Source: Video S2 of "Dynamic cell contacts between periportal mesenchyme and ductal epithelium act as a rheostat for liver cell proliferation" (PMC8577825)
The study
The authors grow ductal cells (the epithelial cells lining bile ducts) from adult mouse liver together with SCA1+ mesenchymal cells from around the portal tract, and ask how the mesenchymal cells affect the ductal cells.

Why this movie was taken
Both cell types, already expanded in culture, were co-encapsulated in small agarose microgels with a microfluidic device, then embedded in Matrigel in mesenchymal medium without added organoid growth factors. Some organoids are touched by mesenchymal cells and others in the same gel are not. Imaging began about day 4-5 after seeding. Ductal cell nuclei are green (nuclear GFP); mesenchymal cell nuclei are red (nuclear tdTomato). Panels, judged from the frames: brightfield (left), fluorescence (middle), merge (right). The printed clock runs from 00:00 to 13:30, read as hours:minutes; 55 frames at 15 min intervals. No scale bar is visible, and no labels mark which organoids are contacted.

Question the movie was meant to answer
How do organoids in contact with mesenchymal cells behave over time, compared with organoids not in contact?

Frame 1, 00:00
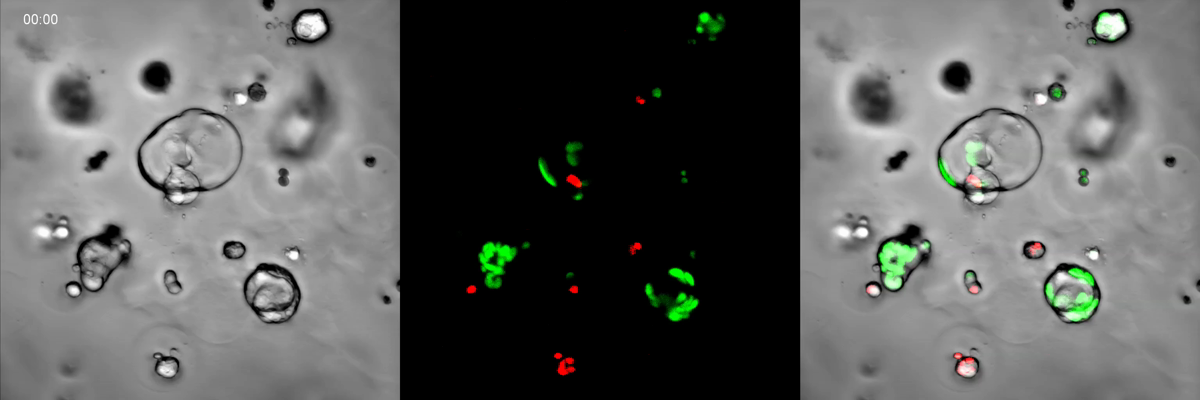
Ductal cells rebuild a simplified bile duct in this gel. They join into a polarised epithelial monolayer, normally with the basal side on the Matrigel and the apical side facing a closed lumen. In ductal organoids generally, ion secretion draws water into that lumen, while tight junctions and a continuous wall hold the pressure, so a cyst's size reflects both cell number and fluid retention. In the liver, portal mesenchymal cells lie just outside the duct. They can supply diffusible growth factors, which matter here because none were added, and signals that need membrane contact, such as Notch ligands. Comparing touched and untouched organoids in the same gel helps separate contact effects from those of shared soluble factors.

The organoids start in different states. The largest is an inflated, thin-walled cyst whose elongated ductal nucleus, seen edge-on along the wall, suggests a stretched epithelium. A mesenchymal nucleus lies where a small cell cluster meets its wall, making it a probable contacted organoid. A smaller, rounder cyst has many ductal nuclei around its lumen and no mesenchymal nucleus visible beside it. Another ductal structure is irregular and crowded, with one mesenchymal cell close by but contact uncertain. Several mesenchymal cells sit apart in small rounded groups. One frame cannot show which organoids are growing.

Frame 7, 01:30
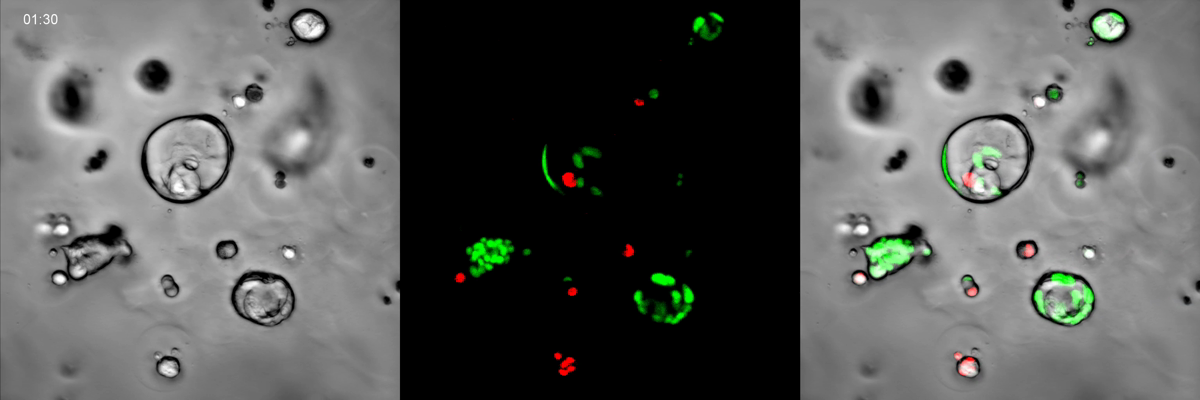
The probable contacted cyst changes shape within 90 minutes, too fast for growth or cell loss alone to explain. An inner boundary sets off a side lobe by 00:30. The lobe narrows, then merges into a single round outline by 01:30, while the small basal cluster comes to lie within that outline. The wall may be drawing the lobe in by actomyosin tension, perhaps with some fluid loss. However, the ductal nuclei also shift relative to one another, so a two-lobed organoid could be turning until its lobes overlap, and the slightly smaller profile does not prove collapse. The mesenchymal nucleus stays with the cluster throughout, which strengthens the case for attachment.

The irregular ductal structure also remodels: its nuclei lose their central gap and spread sideways, and a fine protrusion reaches into the gel from about 01:00. Its neighbouring mesenchymal cell comes up against its edge by 00:15-00:30, and their outlines still abut at 01:30, so brief surface contact is possible although the nuclei stay apart. The cyst without visible mesenchymal contact keeps its lumen and roughly its size while its wall nuclei shift. Differential growth is not yet evident.

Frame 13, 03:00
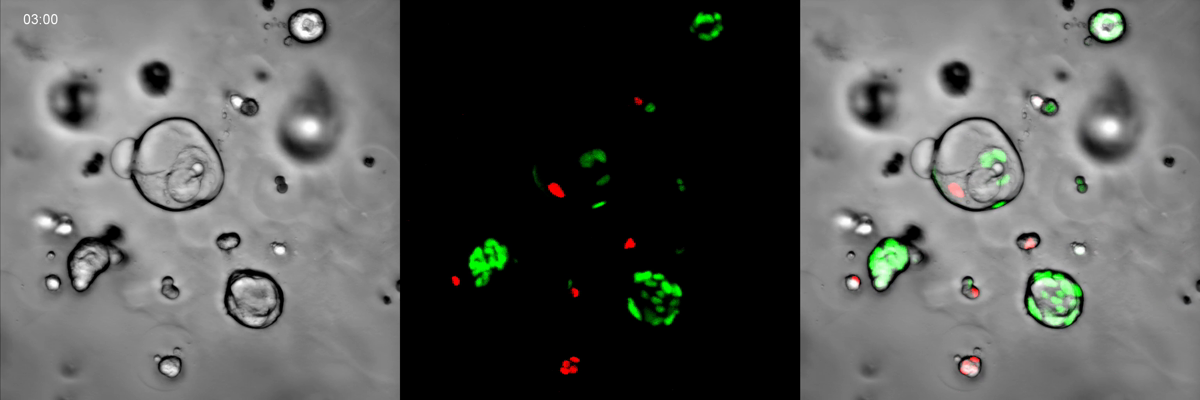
The mesenchyme-associated cyst forms a second lobe and then draws it down, so this remodelling is repeated rather than a single collapse. An inner boundary reappears by 02:00, the lobe bulges from the opposite flank by 02:30, and a cleft cuts between it and the main body. By 03:00 only a small, thin-walled bleb remains outside a rounded main chamber. A constricting neck, probably actomyosin, could be pushing fluid from the lobe back into the body. The cluster's ductal nuclei largely keep their arrangement while the lobe changes, which weakens my earlier idea of whole-organoid turning. The main profile ends near its starting size, so lasting deflation is not shown.

The mesenchymal nucleus lengthens and sits slightly farther from the cluster, as if its cell is spreading along the organoid. Whether it drives the constriction is unknown.

The cyst without visible mesenchymal contact nearly keeps its size. Nuclei now cover its face, which fits wall rotation or rearrangement and need not mean division. The irregular ductal structure withdraws its protrusion and becomes more compact, and the mesenchymal cell that had abutted it stands clear by 02:00, so any contact there did not hold.

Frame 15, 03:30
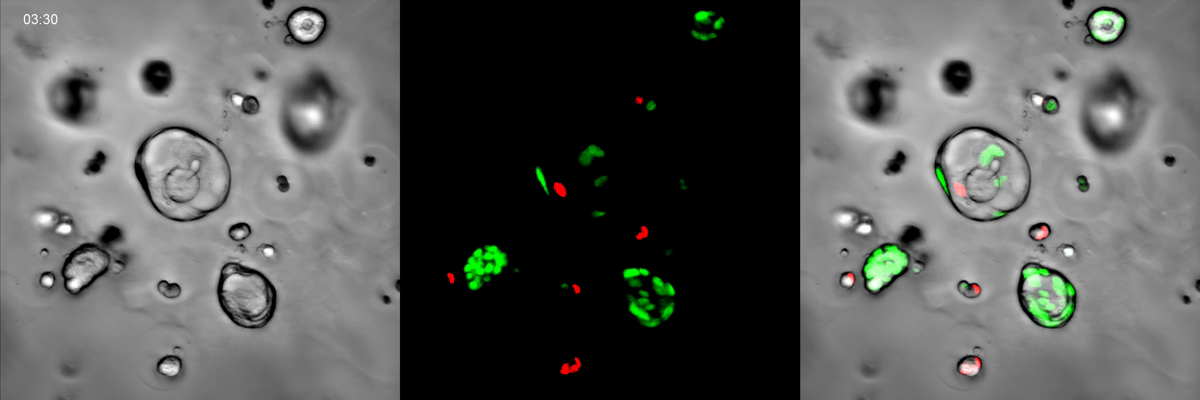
The mesenchyme-associated cyst completes its retraction: the remaining bleb disappears into the main body within 15 minutes, leaving one smooth outline. The main chamber becomes slightly wider as the bleb is lost, so the fluid was probably pushed back into a shared lumen rather than leaked. The wall then thickens where the neck had been, and an elongated ductal nucleus there becomes prominent, as expected if stretched epithelium recoils and gathers; part of the brightening may be that nucleus entering focus. By 03:30 a faint inner boundary on the opposite side may mark a new fold, too early to call a lobe. The mesenchymal nucleus shifts with the cyst, again supporting attachment.

The comparison cyst also changes shape. It lengthens and raises a small shoulder of ductal cells at one pole, while its lumen stays open. Shape change is therefore not exclusive to the contacted organoid. A nearby mesenchymal cell moves, but a gap remains between its body and this cyst.

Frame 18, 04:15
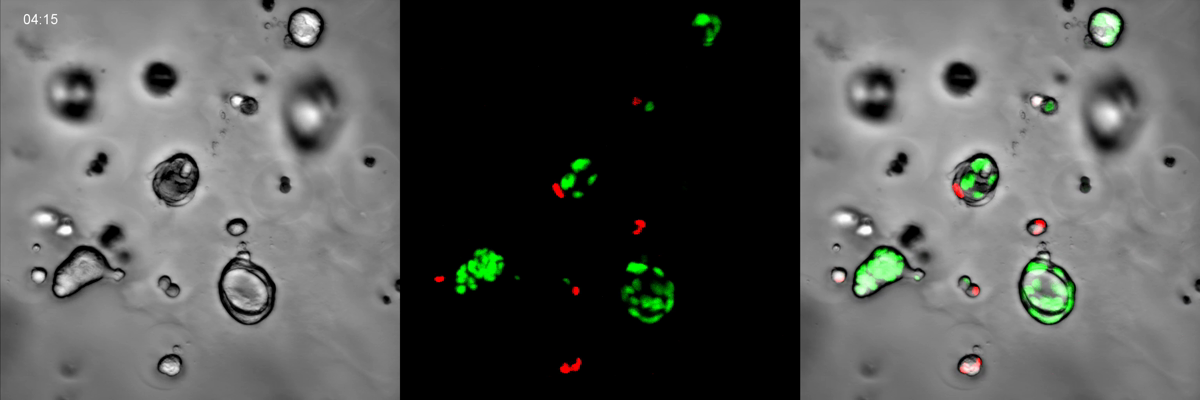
The mesenchyme-associated cyst collapses. At 03:45 it is still inflated, its wall flattened and thickened near the mesenchymal nucleus while a thin-walled lobe bulges opposite, confirming the fold suspected at 03:30. By 04:00 it is a crumpled ball about half as wide, with some 70% of its profile area gone. Losing that much volume within 15 minutes points to the wall or its junctions giving way and lumen fluid escaping; cell loss or slow resorption could not act so fast. Contraction on one side may have overloaded the thin wall opposite, but no tear is visible. Several ductal nuclei gather within the remnant, so the stretched epithelium has largely recoiled rather than vanished. By 04:15 it is compact, with loose folds around it and the mesenchymal nucleus still at its edge.

The comparison cyst keeps its lumen and its oval shape, so gel-wide deflation is unlikely. At 03:45 a thin strand links its pole to a small, faintly GFP-positive body, which is docked on the wall by 04:15; the cyst is probably reeling in a ductal cell or fragment. One collapse cannot show that contact caused it, since ductal cysts can also rupture spontaneously. The irregular ductal structure's link to a small, faintly GFP-positive neighbour stretches into a tapered stalk.

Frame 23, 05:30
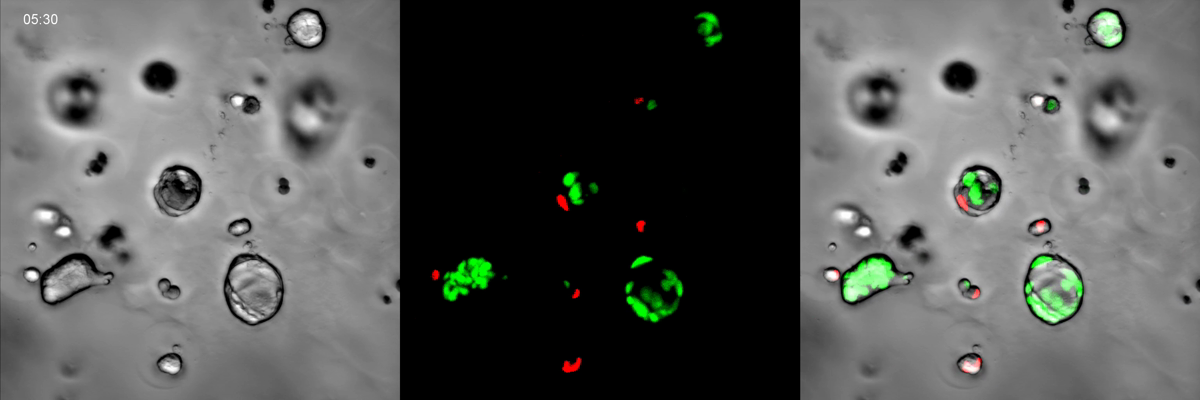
The mesenchyme-associated organoid stays collapsed for 75 minutes, so it has not regained a pressurised lumen by secreting fluid. Its crumpled remnant instead rounds up and its loose folds draw in, as expected if the slack epithelium contracts around the little space left. Two large ductal nuclei pack closer together, while another dims and rounds, which could be a turn out of focus rather than loss of its cell. The mesenchymal nucleus stays elongated along the remnant's edge, so attachment has outlasted the collapse.

The comparison cyst does the opposite. Its profile area grows by about 12%; it absorbs its polar shoulder and thins its wall, with marginal nuclei becoming more spaced and flattened around a nucleus-poorer centre. Fluid secretion stretching an intact epithelium would explain this better than division in so short a time, though a focus shift may exaggerate the thinning.

The irregular ductal structure becomes blockier and travels, with its stalked neighbour, toward the nearby mesenchymal cell, which moves much less. Their gap therefore narrows mainly because the ductal structure advances, without clear contact yet.

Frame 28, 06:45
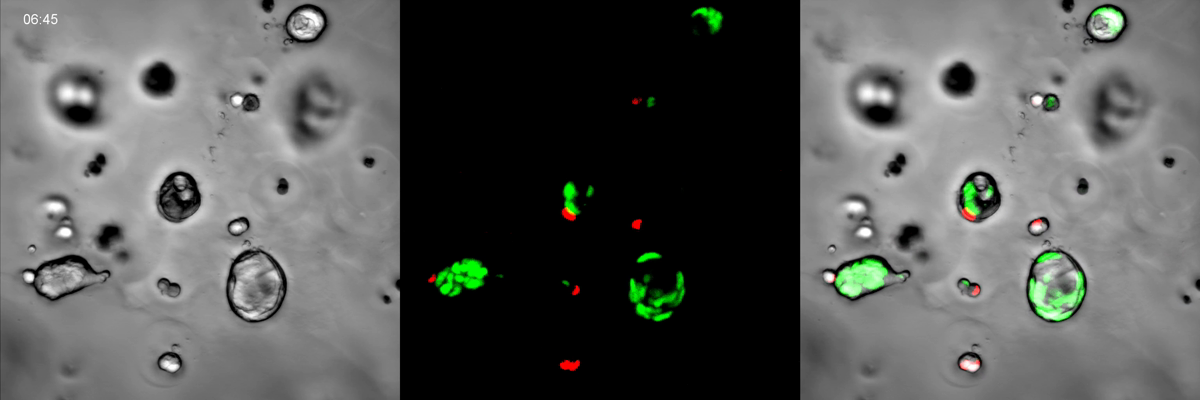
The collapsed, mesenchyme-associated organoid is still remodelling but has not re-inflated. Its remnant gradually changes from round to a narrower oval as the loose outer fold draws in, consistent with continued contraction of slack epithelium. Small bright compartments become clearer inside; they could be trapped pockets of lumen, but folded wall would look similar. The mesenchymal nucleus slides from the flank toward one pole, while the two large ductal nuclei line up and come to overlap it. The cell may be crawling along the basal surface or moving with a turning remnant; overlap in projection does not prove the cells touch.

The comparison cyst keeps its open lumen, and its expansion slows to about 4% in area over the interval. Its nuclei redistribute around the wall, suggesting epithelial movement on top of modest filling.

The irregular ductal structure tapers toward the nearby mesenchymal cell, and their gap closes to apparent contact. It may now be a second contacted organoid, and it has not collapsed so far.

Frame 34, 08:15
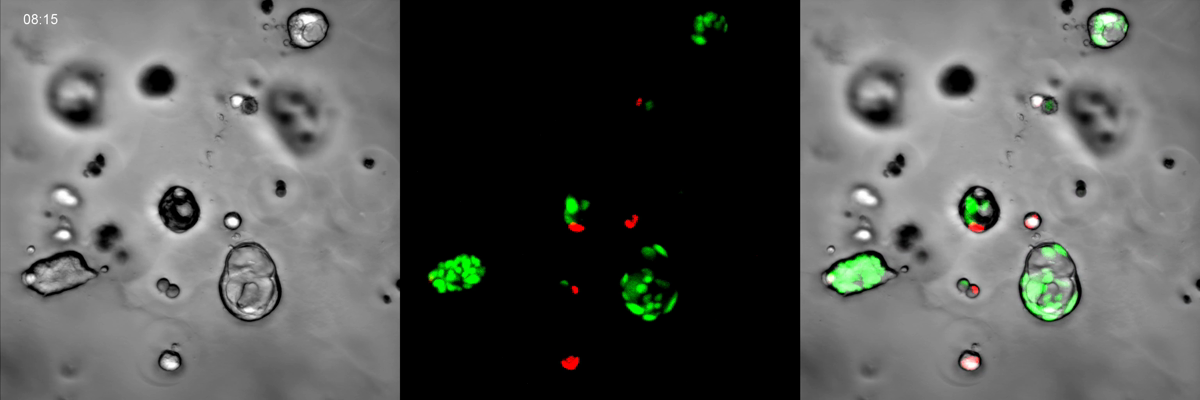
The comparison cyst, still without visible mesenchymal contact, partly divides into two compartments while it keeps growing. A boundary crosses it near one pole by about 07:30 and sharpens, and by 08:15 a shallow waist sets off a smaller, nucleus-poor lobe from a nucleus-rich body. An infolding, contracting epithelium could do this, though overlapping wall folds would look similar. The profile lengthens and its area rises by about 12%, so fluid is retained and probably added. Because the contacted cyst also formed lobes before it failed, lobe formation alone does not signal contact or imminent collapse.

The collapsed organoid becomes slightly smaller and denser, and its inner pockets stay small, so it is compacting rather than refilling. Its mesenchymal nucleus settles at one pole, with little remaining overlap with the ductal nuclei.

The irregular ductal structure pulls away from its small neighbour as the tapered stalk parts at about 08:15. At its opposite tip the tdTomato nucleus comes to lie within the outline of the ductal nuclei while its signal falls to about a third. Contact is therefore more likely than at 06:45; the mesenchymal cell may be tucking under or into the ductal mass, while defocus or injury could explain the dimming.

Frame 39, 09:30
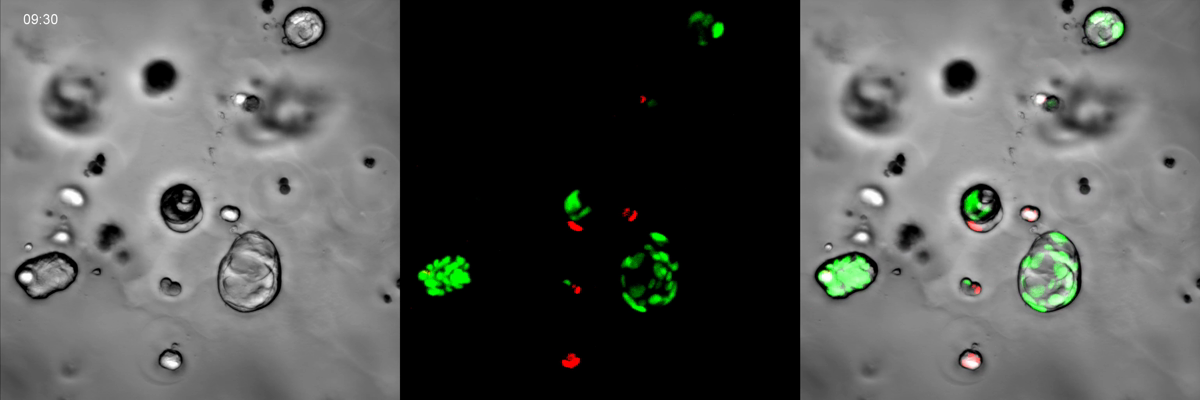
The collapsed organoid starts to open a small fluid space again. Its body is still dense at 09:00, but by 09:15 a pale, thin-walled crescent lies between the dark cells and the outer wall, and at 09:30 the crescent is clearer and the outline slightly larger. The remaining epithelium may have resealed and resumed secretion, although an unfolding slack wall would look similar. The mesenchymal nucleus stays on that outer edge as a gap opens to the ductal nuclei, as if carried outward with the wall. Collapse may therefore be partly reversible, revising the simple picture of compaction.

The comparison cyst loses its clear partition and waist. Nuclei spread into the formerly nucleus-poor lobe and line a nearly unchanged profile, so its lobing was transient and lumen fluid was retained. Its pole now lies very near a mesenchymal cell, making its uncontacted status less secure.

The irregular ductal structure shortens into a compact block and encloses the bright cell body at its tip within its outline. A small tdTomato signal persists there, so this is most likely the mesenchymal cell that reached it earlier, now embedded in or pressed against the ductal mass.

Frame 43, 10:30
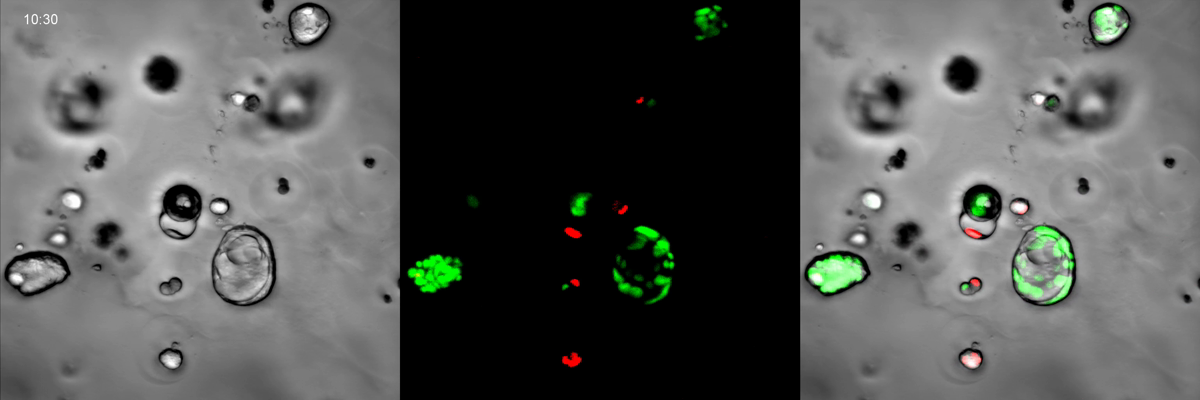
The collapsed organoid separates into a dense ductal body and a thin-walled, clear lobe. Most of the separation occurs between 09:30 and 10:00, then slows. The lobe has no visible ductal nucleus, while the elongated mesenchymal nucleus lies along its far margin. This weakens the idea of an epithelium refilling its lumen: fluid may instead have pooled beneath a detached wall, or the lobe may be a swollen bleb. The remaining ductal nuclei contract into a smaller, blurred mass as their cell body becomes a dark, refractile sphere, and total GFP there falls by about a quarter. Rounding or injury could explain this, but blur from defocus cannot be excluded.

The comparison cyst retains its fluid. A shallow waist returns at 09:45-10:00 and smooths out by 10:30, its nuclei shift toward the margin, and its profile area ends about 6% larger. Its mesenchymal neighbour remains close, but contact is unresolved.

The irregular ductal structure tapers again at one end. A small tdTomato signal still overlaps the ductal nuclei near its opposite tip, so mesenchymal contact appears to last. Despite that probable contact, this solid structure has not collapsed.

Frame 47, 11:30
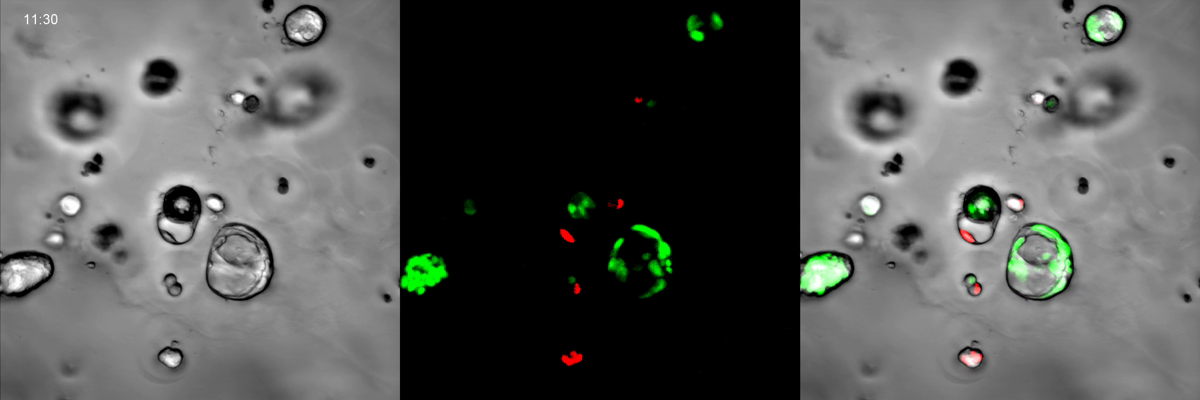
The irregular ductal structure moves bodily toward its mesenchyme-associated tip, while debris elsewhere in the gel stays put. At 11:00 and 11:15 a tdTomato nucleus protrudes from the leading tip, directly against the ductal nuclei. This strengthens the case for contact; by 11:30 the tip has left the field, so the signal's disappearance is not cell loss. The structure is advancing about four times faster than in the first 90 minutes after contact, but it was already travelling this way before contact. The attached mesenchymal cell may be adding pull, yet ductal migration or matrix drawn from outside the field could equally carry both. The ductal nuclei stay tightly packed, with no visible collapse.

In the organoid that collapsed, the clear lobe enlarges slightly and carries the mesenchymal nucleus on its outer wall. The ductal signal in the dark body breaks into dimmer patches, consistent with nuclear fragmentation in injured cells, although defocus could contribute.

The comparison cyst becomes rounder at nearly constant size. An inner boundary sharpens from 11:00 and nuclei concentrate along one flank, so the epithelium is again folding or rearranging while its lumen holds fluid.

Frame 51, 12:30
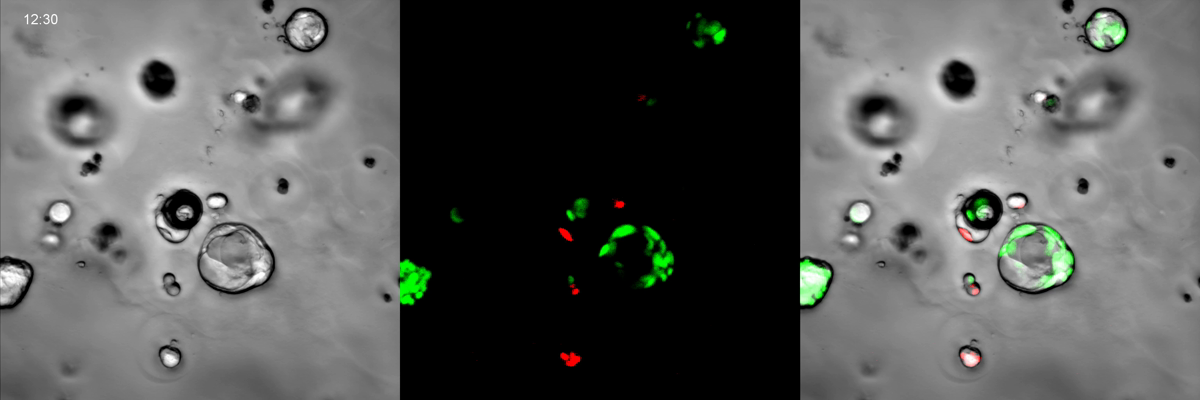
The comparison cyst keeps holding fluid while its epithelium rearranges. Its tall oval widens and shortens into a rounder profile of similar size, so this is probably redistribution under lumen pressure rather than growth. Ductal nuclei elongate along its pole facing the collapsed organoid, while the inner partition opens into a scalloped boundary, probably another fold. A gap to its mesenchymal neighbour remains.

In the collapsed organoid, the dark ductal body encroaches on the clear lobe, which is no longer enlarging. The mesenchymal nucleus stays on the outer wall. GFP shrinks to one broad, dim patch and one small, brighter one, consistent with continuing ductal decline, though defocus remains possible.

The irregular ductal structure keeps moving steadily out of the field, nuclei still tightly packed. The small remnant that its stalk once held, now without visible GFP, drifts the same way more slowly. So does a separate rounded, GFP-positive cell that has come into focus nearby, while the collapsed organoid stays put. Unattached bodies moving together suggest locally pulled matrix, so the structure's movement need not be migration alone.

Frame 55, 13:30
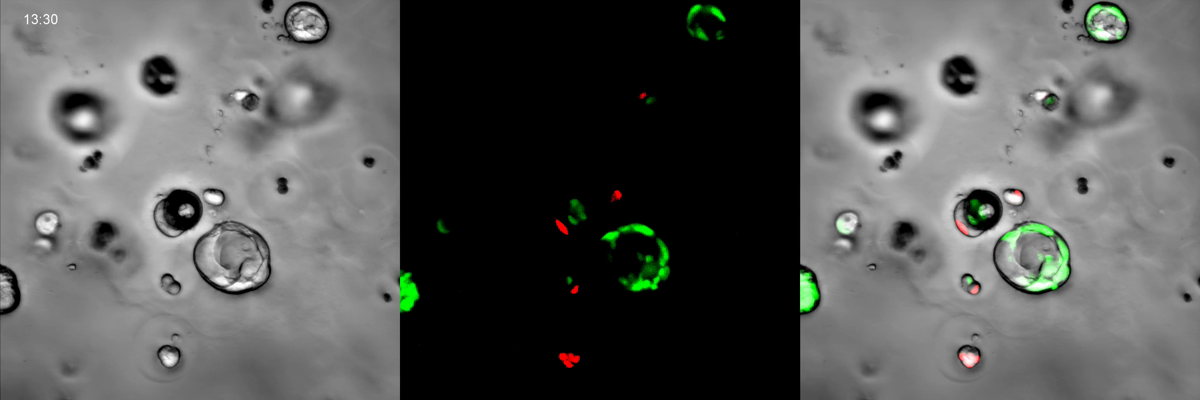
The two cysts without visible mesenchymal contact end the movie still holding lumen fluid. In the comparison cyst, a ridge appears near one flank by 12:45, and by 13:30 it curls into the lumen. GFP-labelled nuclei follow the outer wall and this ridge while the profile barely changes, so the epithelium is probably infolding under tension without leaking. Its mesenchymal neighbour stays separated by a gap. A smaller cyst at the field edge keeps its size while its nuclei shift from patches across its face to a ring around a clear centre, by wall rearrangement or rotation.

The collapsed organoid never regains a nucleus-lined lumen. Its dark body persists with dim, patchy GFP, and the mesenchymal nucleus remains on its edge, apparently outlasting much of the ductal epithelium.

The irregular structure's exit slows after 13:00, and its visible nuclei stay packed. So one contacted cyst collapsed, while a probable contacted solid structure did not. This fits contact-linked ductal loss, but cannot prove contact caused it.

